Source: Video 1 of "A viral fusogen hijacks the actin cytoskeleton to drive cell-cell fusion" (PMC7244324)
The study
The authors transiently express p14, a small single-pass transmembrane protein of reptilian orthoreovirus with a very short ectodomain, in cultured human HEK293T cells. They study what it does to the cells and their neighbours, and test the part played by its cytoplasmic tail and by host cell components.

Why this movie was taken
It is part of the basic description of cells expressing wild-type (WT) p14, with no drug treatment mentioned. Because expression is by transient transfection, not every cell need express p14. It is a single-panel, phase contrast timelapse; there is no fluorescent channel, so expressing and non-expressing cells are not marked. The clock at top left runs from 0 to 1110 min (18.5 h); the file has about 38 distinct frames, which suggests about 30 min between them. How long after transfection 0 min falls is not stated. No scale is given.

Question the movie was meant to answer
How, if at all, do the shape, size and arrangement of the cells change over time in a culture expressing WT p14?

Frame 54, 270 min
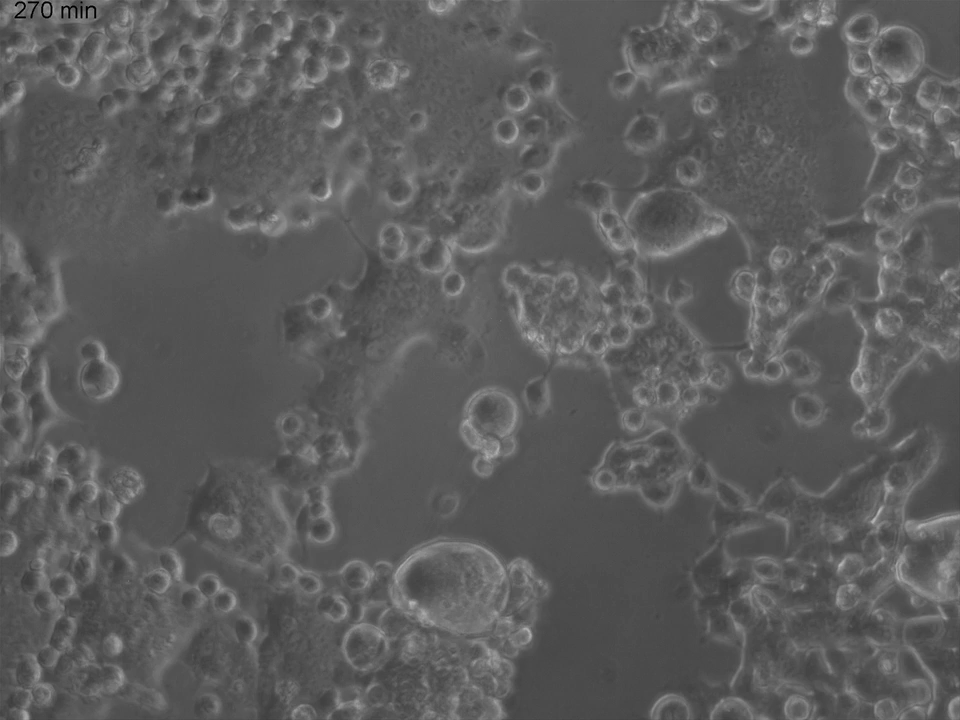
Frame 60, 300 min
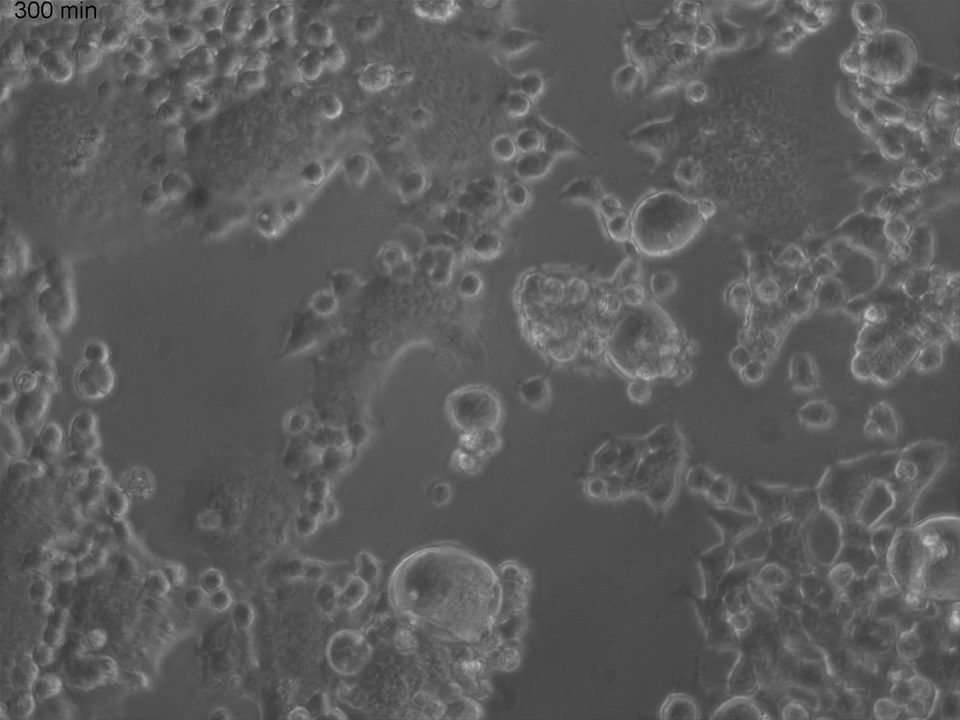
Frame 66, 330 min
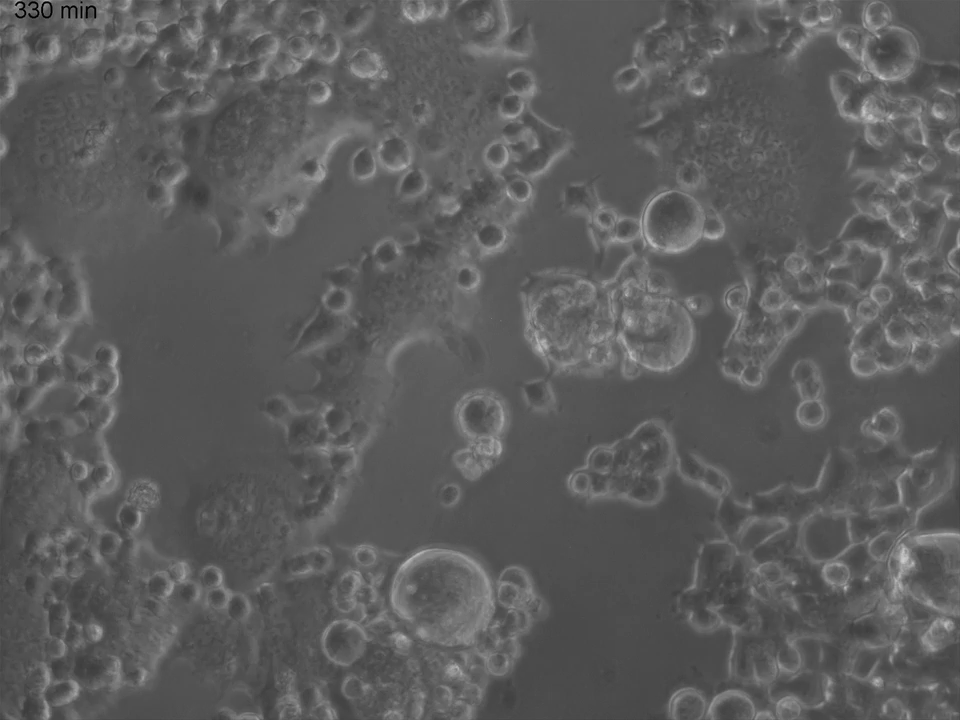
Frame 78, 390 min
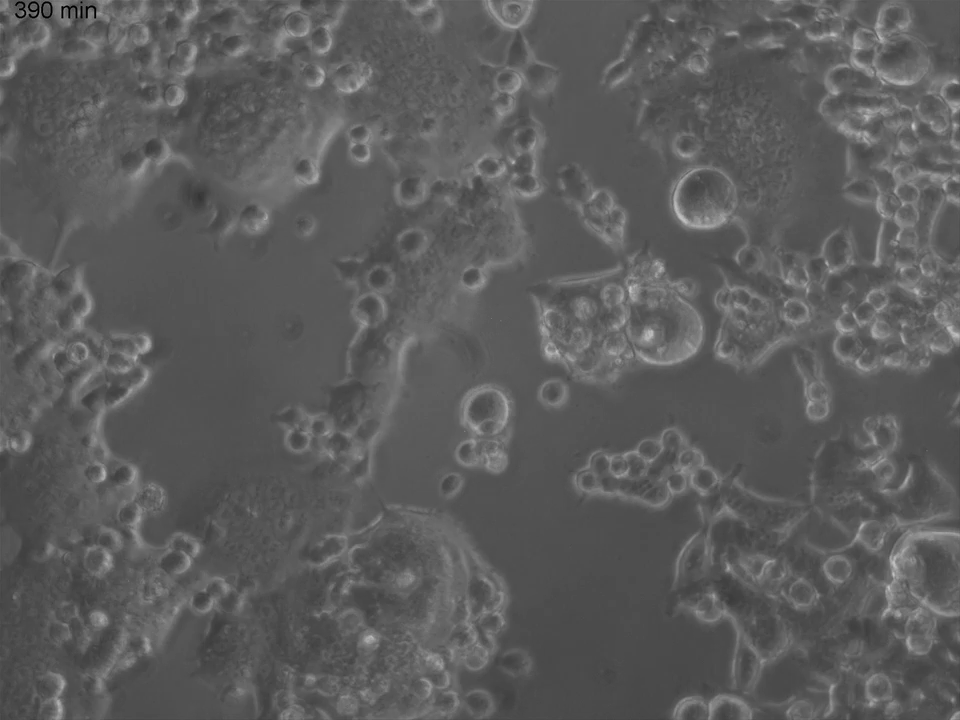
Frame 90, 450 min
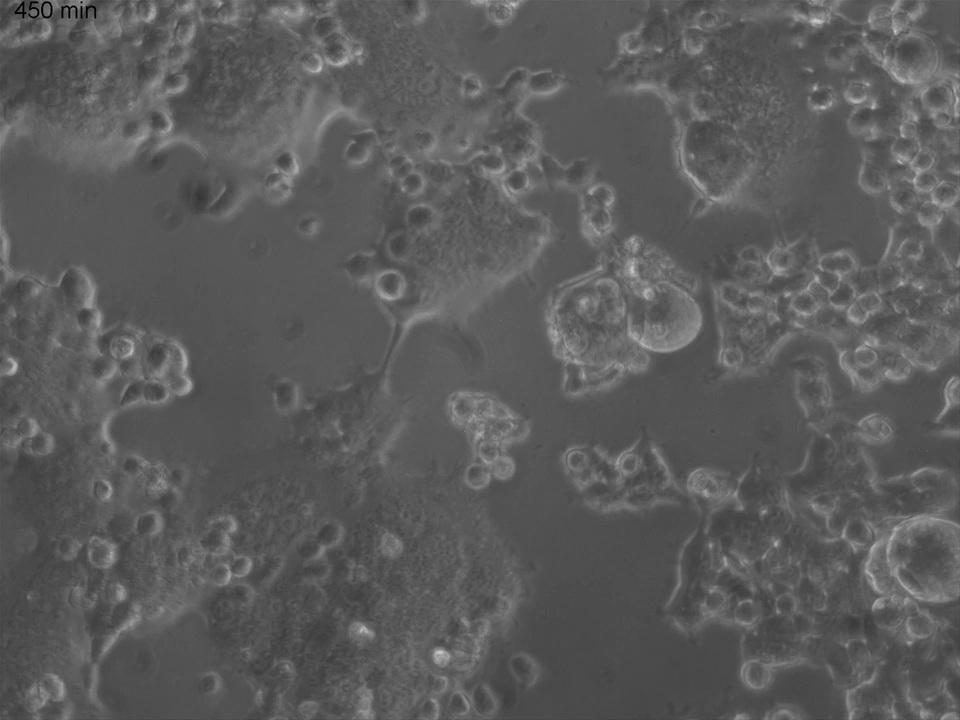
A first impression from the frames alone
Rounded syncytia do not flatten directly: they pass through a lobed, morula-like state, then respread as one sheet. In the frames, the smooth sphere (330 min) is replaced by 360 min by a mass of bright, roughly cell-sized lobes about twice as wide. By 390 min it has a smooth thin margin and curved ridges, and by 450 min it is a flat stippled sheet. The small sphere below the central cluster becomes a lobed clump by 420 min and is smooth again by about 570-600 min. The rounded half of the central cluster becomes knobbly by 510 min. Simple loss of cortical tension should let a smooth sphere spread smoothly, so cell-sized lobes suggest something else. Possibilities are abortive cleavage furrows around many nuclei, large-scale blebbing, sudden volume loss that wrinkles excess membrane, or cell units inside the sphere that never fully merged. Round cells stuck to the sphere probably contribute some lobes. The sequence is seen; the mechanisms are inference.

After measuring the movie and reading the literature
Rounded giant fused cells turn lumpy, then flatten
In one movie, four of the eight giant fused cells that were followed drew up into smooth balls for two and a half hours or more and then broke into clusters of roughly cell-sized lumps, most of which soon merged or flattened; why they do so is untested.

A syncytium is one cell with many nuclei, made here when p14 fuses HEK293T cells. The first reader saw rounded syncytia become lobed before respreading. First, what is missing: the movie has no nuclear or membrane label, so the cause cannot be tested, and no second movie or p14-negative control can show repeat or absence.

I followed eight rounded bodies. Four became lobed after a smooth phase (A, B, C, E). One, D, flattened smoothly beside another sheet; F and G left the field smooth; J vanished between frames. So the sequence is seen in four of five bodies with a visible end, and the claim that rounded syncytia never flatten directly is too broad.

A is clearest: a stippled sheet at 120 min, retracting at 150, a smooth ball from 180 to 330, covered in cell-sized lobes at 360, smooth-margined at 390, flat soon after. Its circular-rim score falls to the level of crowded places without a sphere. B, C and E rest mainly on the eye. The rim score does not fall for C, and a lobe counter failed its controls, scoring smooth A at 240 min above lobed A and falling in B when it looks knobbly.

Why might it happen? Four bodies, A to D, stay smooth for 150-180 min although they start at different times, and lobes come just before spreading. That is the order of mitosis: rounding, cleavage, respreading. Many spindles in one cytoplasm could start many furrows, few of which complete. I put failed division at about 50%. Against it stand D, E (at least 210 min), F (at least 390 min) and C, which stays lobed for two hours; nuclear texture gave no verdict. Non-mitotic blebbing is the main rival. Adherent cells surely add lobes, but A's face carried few at 330 min.

The source paper uses this movie only to show syncytium formation. Figures 1, 2, 4, three supplements and one response image show fixed fields, blots, counts or single fusions. The nearest paper I opened describes giant cancer cells with endomitosis and morula-like forms; another p14 study reports shrinking and lysis. What is left as new is a descriptive sequence in four p14 bodies of one movie: a new case of a known kind.

The decisive test is H2B and membrane imaging every 1-2 minutes, with and without a CDK1 or Aurora B inhibitor.

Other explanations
1. Blebbing or cortical collapse without mitosis, with recovery (about 22%). For: p14 drives actin assembly through its tail (source paper); blebs and folded surplus membrane look alike; F's length and C's 120 min of lobes suit it. Against: similar 150-180 min in A-D; the lobed bodies respread. Test needed: CDK1 or Aurora B inhibition with H2B; not possible here.
2. Lobes are adherent separate cells over a body that flattens smoothly (about 15% as the whole story; almost certainly part of it). For: round cells hang on A, B, C and E before lobing; the left half of the central cluster is a lasting heap of round cells. My lobe count could not exclude it. Against: A's face carries few cells at 330, is covered at 360 and mostly clear by 420; attached cells at its right are told apart from 330 to 390; little remains of C's smooth outline at 420 by eye, though its rim score does not fall.
3. Cell units never fully merged inside the ball (about 7%). Against: single smooth outline for 150 min or more; A was one stippled sheet before. No dye exchange to test it.
4. Sudden volume loss wrinkling membrane (about 6%). Against: rounded, cell-sized lobes; volume not measurable.
5. Drift, focus or compression: rejected as cause; neighbours stay sharp and bodies change at different times.

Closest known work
Nearest: PMC9957731 (opened at passages): polyploid giant cancer cells undergo multipolar endomitosis without cytokinesis, form membrane pockets and morula-like shapes, and lose internal cell boundaries ('decellularization'). Same: giant cell, transient morula-like form, boundaries lost. Differs: cancer organoids over days, not viral-fusogen syncytia, not a ball that lobes within 30 min and then spreads. Left as new: only the sequence in 4 p14 bodies of one movie.
PMC11770199 (opened at passages): p14 syncytia in HCT8 and A375 enlarge to about 16 h, shrink at 20 h and lyse. Same fusogen, time-lapse. Differs: shrinking leads to lysis; no lobing and respreading in passages returned.
PMC6721694 (opened at passages): polyploid cells from fusion or failed cytokinesis divide multipolarly more often, after heat stress.
PMC7349700 (opened at passages): electrically fused Dictyostelium form unilateral furrows; cites the same in electrofused PtK1 cells (Savoian et al., not opened).
PMC8043463 (opened at passages): spike syncytia in 293T cells, no rounding or division passage. PMC4795661 (keyword search only, no match).

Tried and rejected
Small-circle lobe count: fails its own controls (smooth A scores 9 at 240 min, the visible heap of cells only 4-5), does not support lobing in B or E, so not used. Local contrast: misses the visible lobing of A. Texture period, autocorrelation and dark-dot density for nuclear size or number: overlap with an unrounded sheet and depend on focus; finer look after respreading in enlarged views cannot be called nuclei. Rim score: clear for A, weak for B and E, against for C, lost D after 360 because its search window did not follow it. Not done: blinded scoring, timing of single-cell mitosis (most unfused cells are always round, and sampling is 30 min), volume. Drift, repeated frames and focus do not explain the result.

